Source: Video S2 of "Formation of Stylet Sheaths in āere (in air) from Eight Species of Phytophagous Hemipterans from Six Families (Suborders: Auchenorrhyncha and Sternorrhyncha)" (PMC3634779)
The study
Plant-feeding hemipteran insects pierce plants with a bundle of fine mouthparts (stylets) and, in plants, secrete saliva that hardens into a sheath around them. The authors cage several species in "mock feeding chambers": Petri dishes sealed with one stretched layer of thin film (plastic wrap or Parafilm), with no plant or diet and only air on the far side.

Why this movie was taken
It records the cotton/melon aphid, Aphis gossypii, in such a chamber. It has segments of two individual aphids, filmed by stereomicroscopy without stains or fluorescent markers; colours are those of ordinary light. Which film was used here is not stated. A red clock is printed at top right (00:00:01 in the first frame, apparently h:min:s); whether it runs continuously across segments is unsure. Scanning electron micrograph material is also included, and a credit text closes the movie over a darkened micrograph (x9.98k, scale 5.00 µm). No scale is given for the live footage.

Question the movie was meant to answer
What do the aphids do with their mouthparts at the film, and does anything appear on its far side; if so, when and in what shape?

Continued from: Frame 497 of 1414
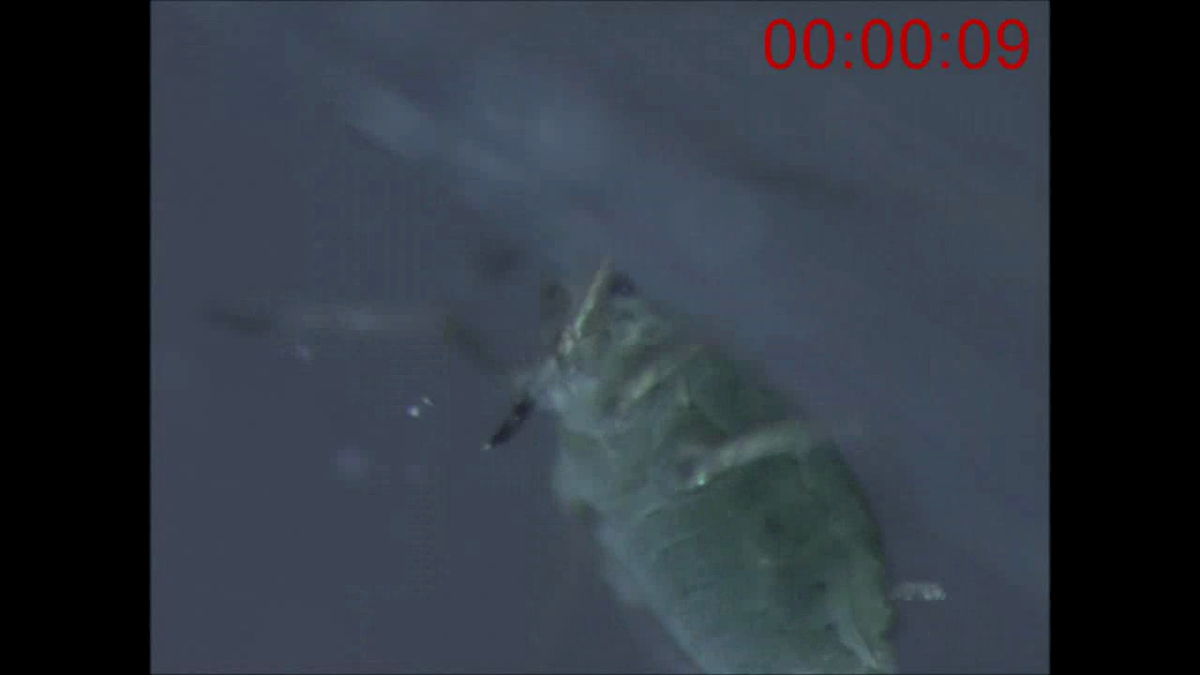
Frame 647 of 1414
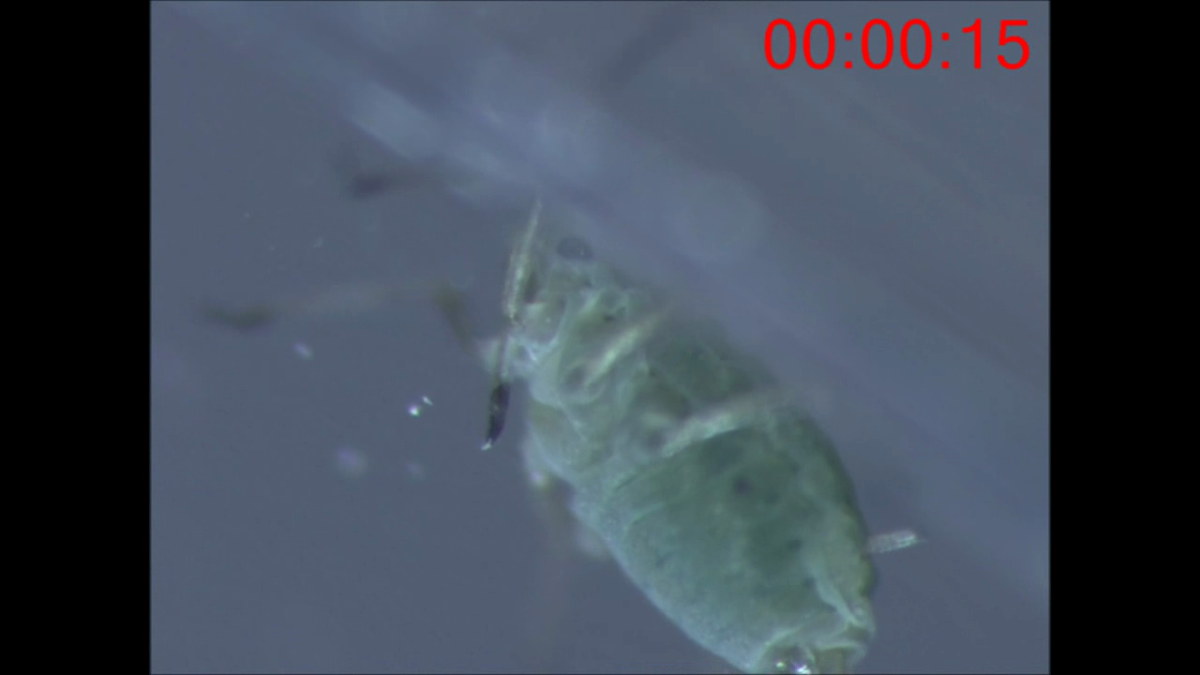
The second aphid breaks its stillness and shifts its body around a labial tip that stays nearly fixed, as the first animal did. It holds almost motionless until just before 13 s, when the labium begins to tilt. By 14 s the head has turned and a blurred appendage, a leg or antenna, has moved forward. By 15 s the whole body has advanced headward and toward the tip. The labium pivots roughly 30 degrees, yet its dark tip keeps almost the same place relative to the specks nearby.

That an appendage attached at the head pivots about its tip while the body moves strengthens the view that the tip is braced on the film; a planted foreleg is not fully excluded. The shift could bring the head closer to above the tip, where head muscles could push the stylets out more directly, but rebalancing or loosening the tip before leaving remains possible.

The bright point also stays at the tip. From between 12 and 13 s its end nearest the tip is slightly brighter and more extended, and it stays so. As in the first aphid, this accompanies tilting of the labium, so exposure of material already there explains it at least as well as new saliva, and penetration remains unproven.

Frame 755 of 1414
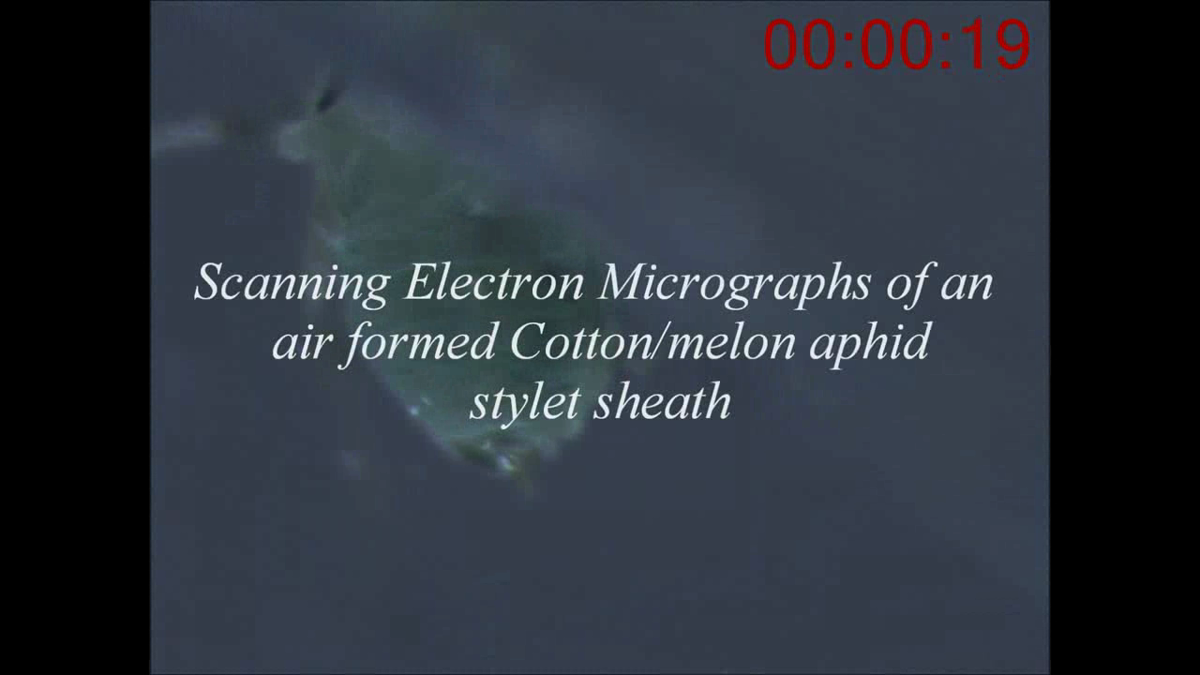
The second aphid ends its probe and walks off headfirst, leaving the bright point on the film. Still within 15 s on the clock, its dark labial tip lifts clear. By 17 s the body has advanced far enough for the abdomen to lie over the spot, and it is still passing at 19 s. The tip travels with the head and thorax instead of stepping like a foot, which confirms it as the labium, not a foreleg. The shift just before now looks more like the start of departure than positioning for deeper piercing.

As the tip lifts, the point appears brighter and larger, with a short, bent outline. This is best read as its covered end coming into view, because the change is abrupt and it keeps its shape afterward. It stays put and remains visible against the abdomen, so it lies on the observer's side of the aphid, on or in the film. A similar residue after a second probe makes gelled saliva, perhaps a flange or short sheath, more likely than a stray particle. Its growth was not clearly seen, and which face of the film it occupies is unresolved.

The new title says a sheath formed in air; the micrographs must show its shape.

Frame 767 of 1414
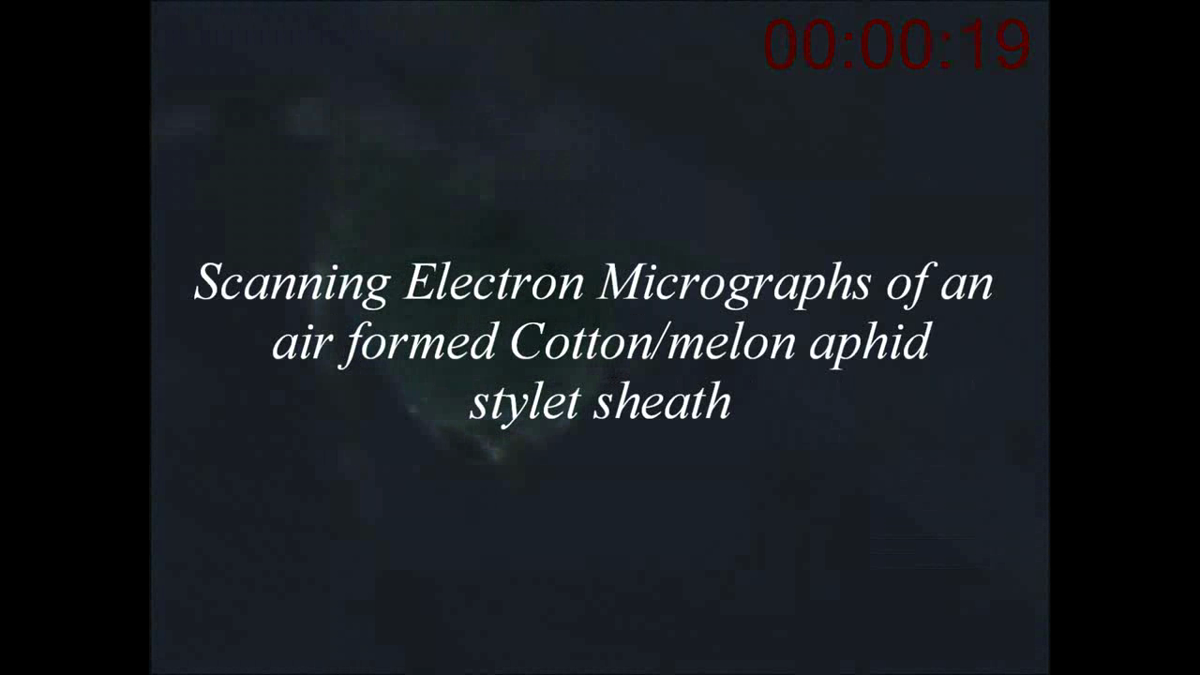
The second aphid shows no new mouthpart behaviour before its segment fades out. Its abdomen shifts at most slightly headward, consistent with the departure already under way. The clock stays at 19 s, and nothing can be seen lengthening or spreading on the film. The loss of the bright point is due to the fade, not drying or dissolving.

Both aphids therefore left a bright point behind after holding the labial tip still, but neither was clearly seen piercing the film or building a sheath. The opening title credits the first segment with a sheath formed in air across plastic wrap; the present title announces micrographs of one air-formed sheath without saying which aphid made it.

If so, the saliva must be able to set without plant chemistry or surrounding tissue. In other aphids the main sheath protein is probably a cysteine-rich one cross-linked by oxidation (PMC5156713), and sheaths formed in diet low in oxygen come out flatter and less distinctly beaded (PMC3462764), so air should favour setting. The micrographs can test shape: discrete beads would fit rapid hardening between pulses, while a flat smear would be weaker evidence. A stylet canal may be hidden inside.

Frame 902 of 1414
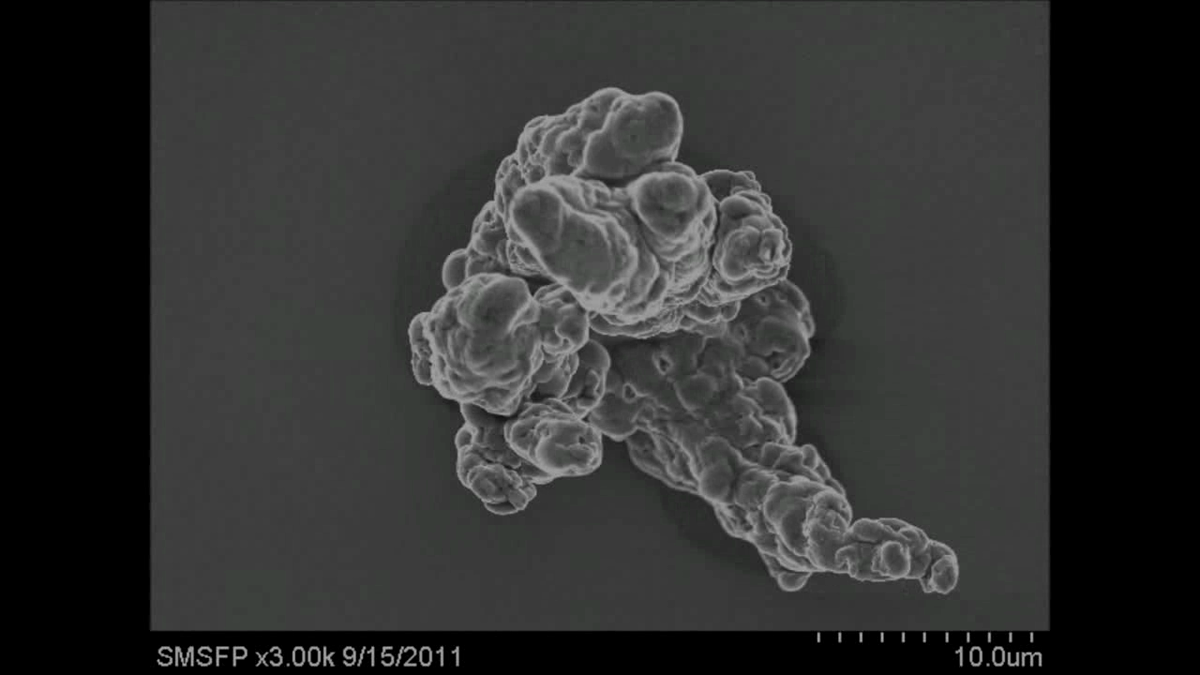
The gelling saliva of a cotton aphid has set in air as a solid, branched mass of fused beads. This is a still of a finished deposit, said by the title to be an air-formed sheath but not linked to either filmed aphid. By the scale bar it is about 25 µm across. One arm extends roughly 20 µm, tapering to a beaded tip about 2 µm wide, while shorter lobes crowd around its broad end.

Such beading probably records secretion in small pulses, each gelling before the next merged completely. In other aphids, sheaths formed in diet are also beaded, taper toward the tip and carry short side branches; each drop hardens, the stylets advance through it, and the next drop is added (PMC3462764). The lobes here may mark repeated extension in new directions, but saliva piling up around one path could look similar.

The deposit is neither a plain smooth tube nor a shapeless blob. Small pits are visible, but no clear stylet channel, so the surface cannot show whether it is hollow. The smooth background is probably film, though its face is not identified.

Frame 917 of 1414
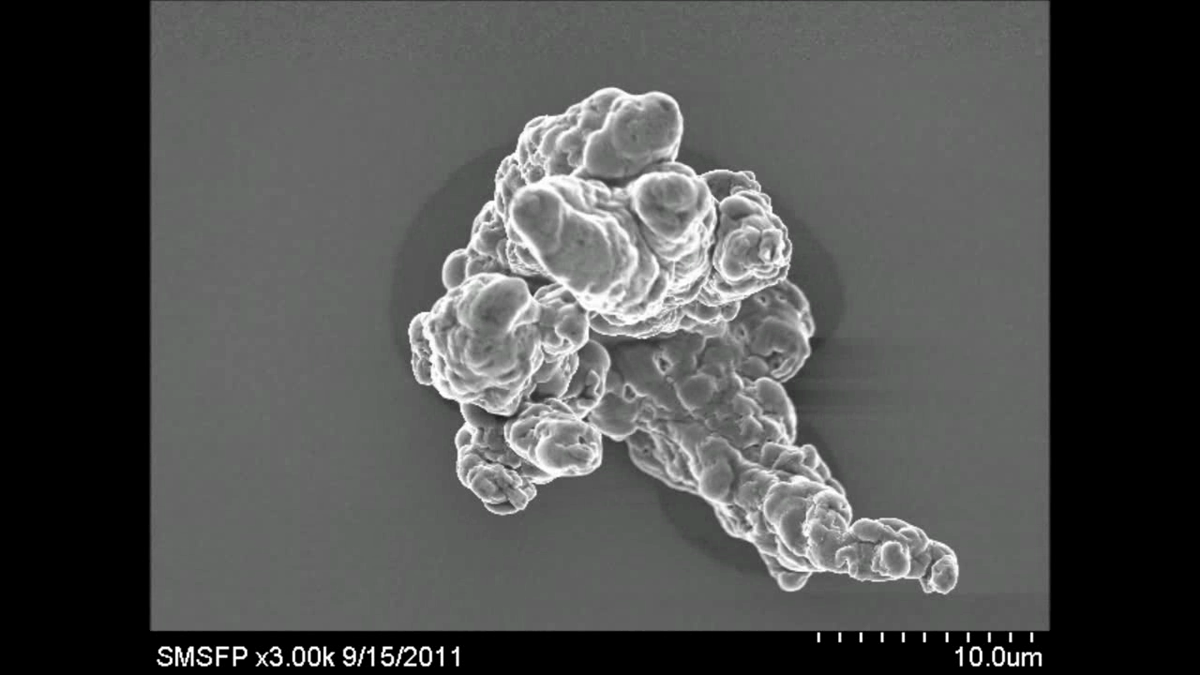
The salivary deposit is already set, and nothing in it grows, flows or shrinks here; the still merely brightens as it fades in. The added contrast clarifies its build. The rounded lobes overhang the broad, shaded start of the long arm, so the saliva hardened as a three-dimensional structure rather than spreading flat as a wet droplet would. This fits fast setting in air: in another aphid, sheaths formed with little oxygen were flatter and their drops merged more (PMC3462764).

A darker zone borders the mass. It could be a thin dried film of watery saliva, but shadowing or charging in the electron microscope is at least as likely, so it does not show a second secretion.

The clearest pit on the arm is under 1 µm wide, probably too narrow for the whole stylet bundle; trapped bubbles or shrinkage could explain it. The arm's tip looks closed, but that does not argue against an internal canal. In another aphid, sheaths kept an empty canal inside after withdrawal, although the entry site was plugged (PMC3462764). Here the interior is simply not seen.

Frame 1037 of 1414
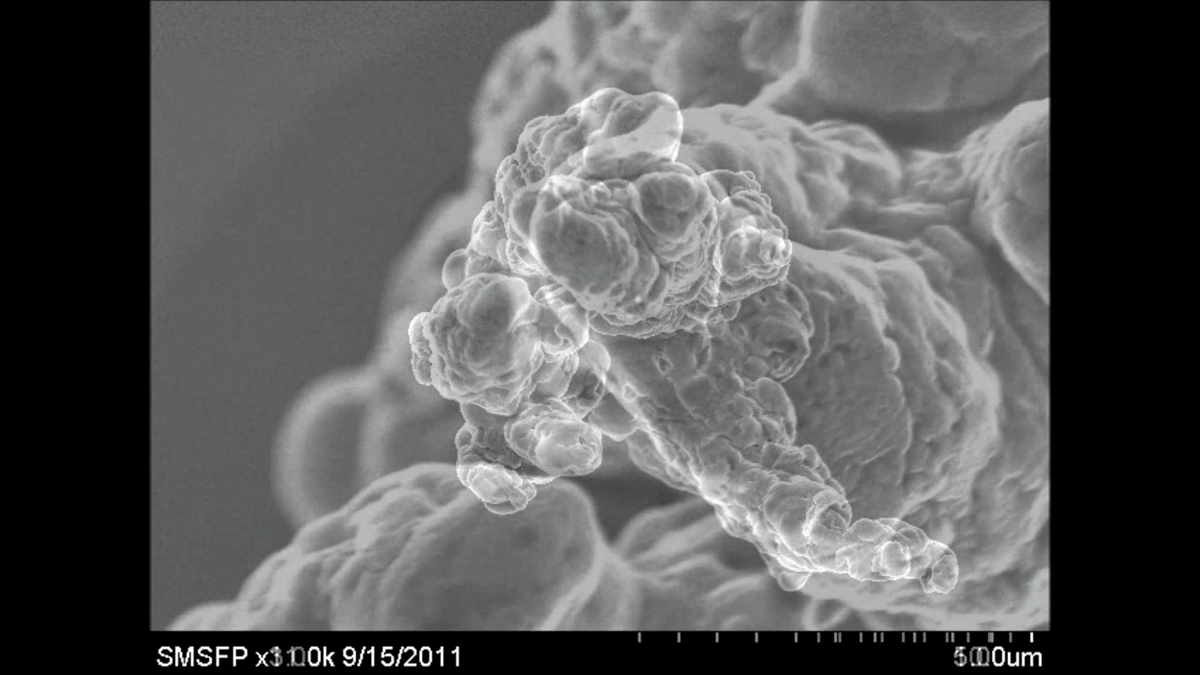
The hardened salivary deposit does not change here; the video dissolves from the whole mass into a closer view of what appears to be the same one. A small bead beside a broad, elongated lobe and another rippled lobe match the earlier arrangement, enlarged about 3.7 times by the two scale bars. The apparent swelling is therefore magnification, not new secretion.

The enlarged lobe has a folded flank, with ridges spaced roughly half a micrometre to a micrometre apart, that merge into its body rather than lying as separate grains. This supports the earlier pulsed-secretion reading: each small addition of gelling saliva probably bonded to the last before fully hardening. Wrinkling as the gel's outer skin dried and shrank is another explanation, and both could contribute.

No stylet opening can be recognised, but the blended images hide detail, so whether the lobes are hollow remains unresolved.

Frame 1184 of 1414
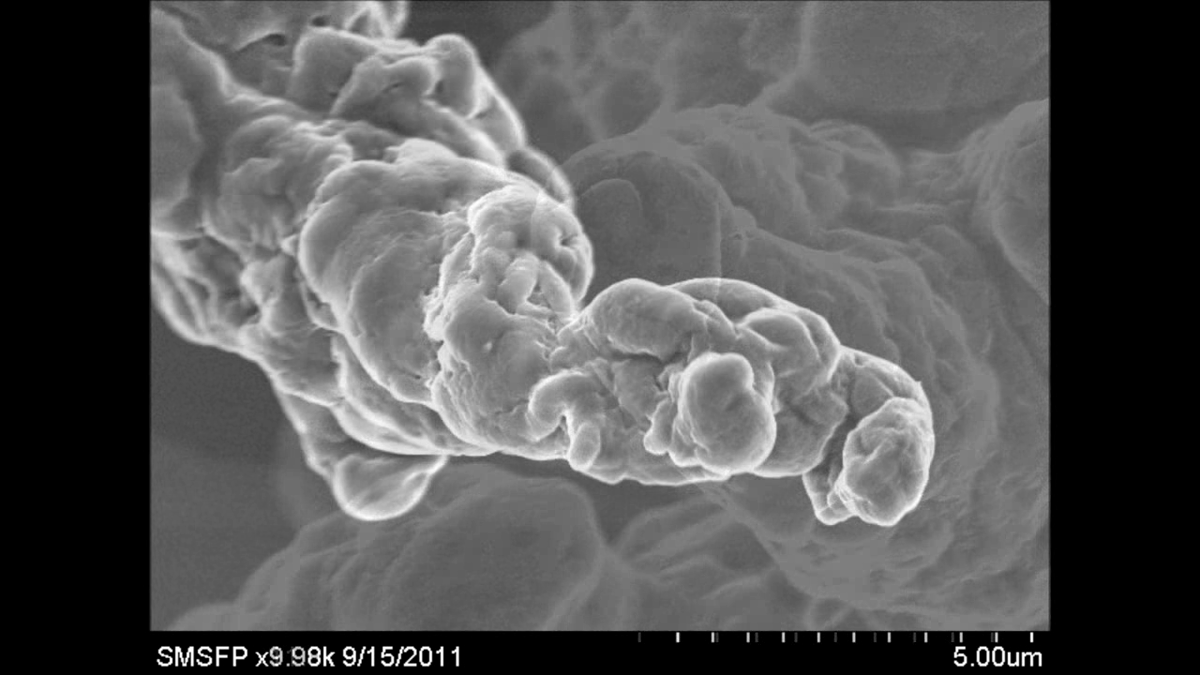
The deposit is already finished, and the video only moves between fixed views of it, so no secretion is seen. The closer views show how the saliva probably set. The broad lobe is closed by a smooth cap about 2.4 µm wide, edged by a curved seam, as if a last pulse gelled over firmer material; a crack from drying or the electron beam would look similar. Its ridges are confined to the flank, while the near face is smoother and pitted.

The second view is apparently the long arm's far end, recognised by the bead on its margin. Overlapping lobes step down to a rounded terminal bead about 1.3 µm wide, and the marginal bead is drop-shaped, supporting pulsed release of saliva that was briefly fluid and then set. The terminal bead is probably too narrow to have enclosed the full stylet bundle. Since aphid stylets taper to tips of about 1 µm (PMC5156713) and advance through each drop after it hardens (PMC3462764), it may be a last drop placed at the tips and never pierced. No open channel is visible, though one could lie hidden inside the arm.

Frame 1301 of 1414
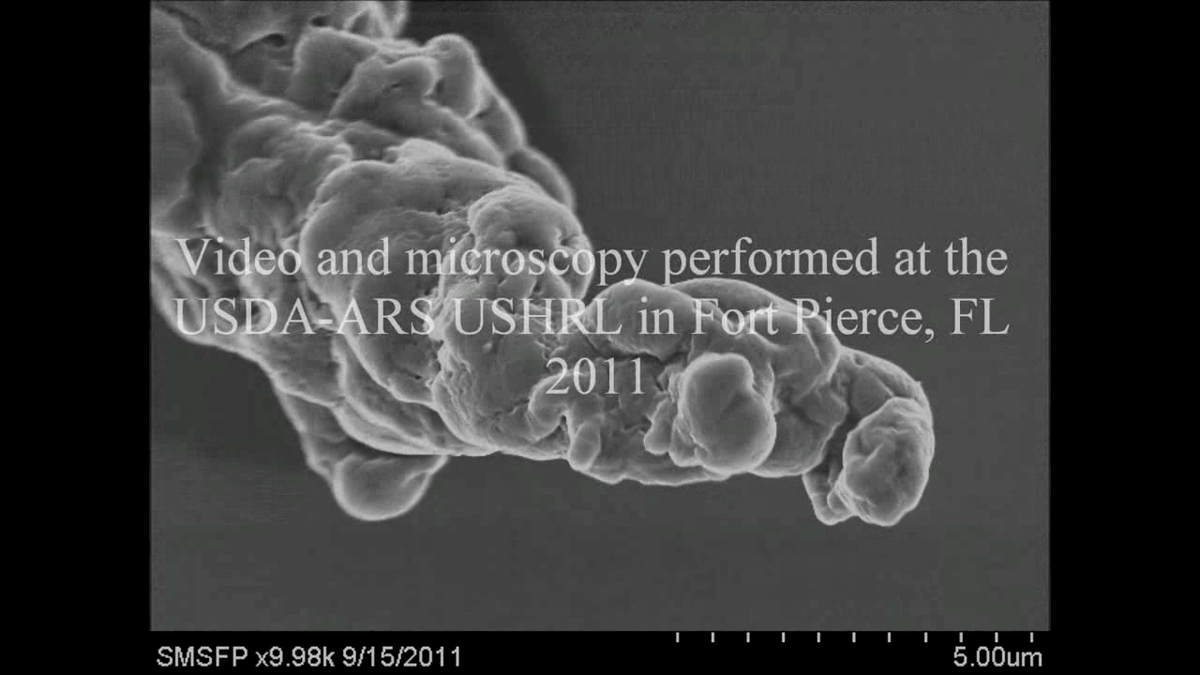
The salivary deposit is fixed and does not change; the earlier view clears away, then the image dims behind the credits. Seen alone, the arm steps down from lobes about 4 µm across to a middle stretch under 3 µm and then the small terminal bead. Later pulses may have delivered less saliva, or the wider part may have received extra coats, but the order of deposition is only inferred. A taper toward the tip is also typical of beaded sheaths that another aphid forms in diet (PMC3462764), so it fits a sheath built outward from its entry point.

The movie therefore shows two aphids each holding the labial tip to the film and walking away from a bright point at that spot, and separately a finished, beaded salivary structure said to have formed in air. Neither spot was seen empty beforehand, so a pre-existing particle remains possible. Together these suggest that gelling saliva can be released and set without plant tissue. Stylet penetration, the sheath's growth and timing, and a hollow channel were not shown.

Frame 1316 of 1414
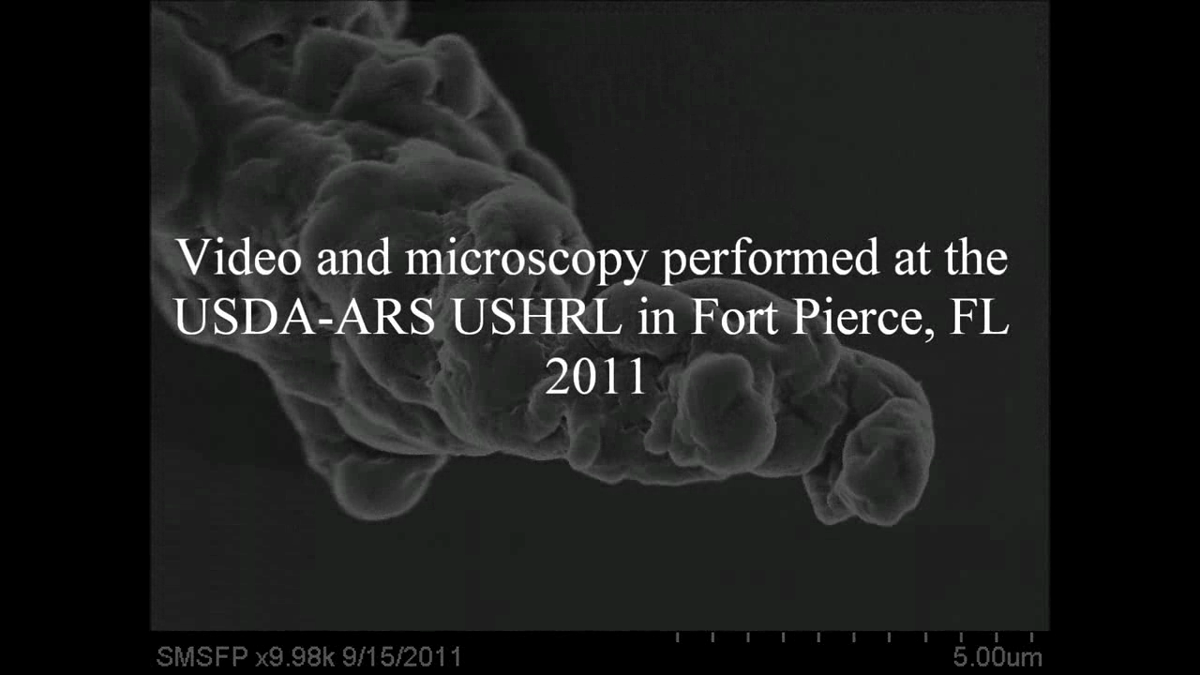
The set saliva does not change in this interval. Each lobe, the drop-shaped bead and the terminal bead keep their outline and position, and the loss of contrast is only the video dimming behind the credits. A still micrograph of a finished deposit can record what the saliva became, but not how fast it gelled or in what order its lobes were added.

The deposit does keep rounded, overhanging lobes under the electron microscope, which fits a cohesive gel that holds its shape rather than a watery secretion drying to a thin residue. In other aphids, cross-linked sheath proteins probably give this firmness. How the sample was prepared is not stated, so drying or coating may have added stiffness or surface wrinkles. Piercing, sheath growth and an internal stylet channel remain undemonstrated here.

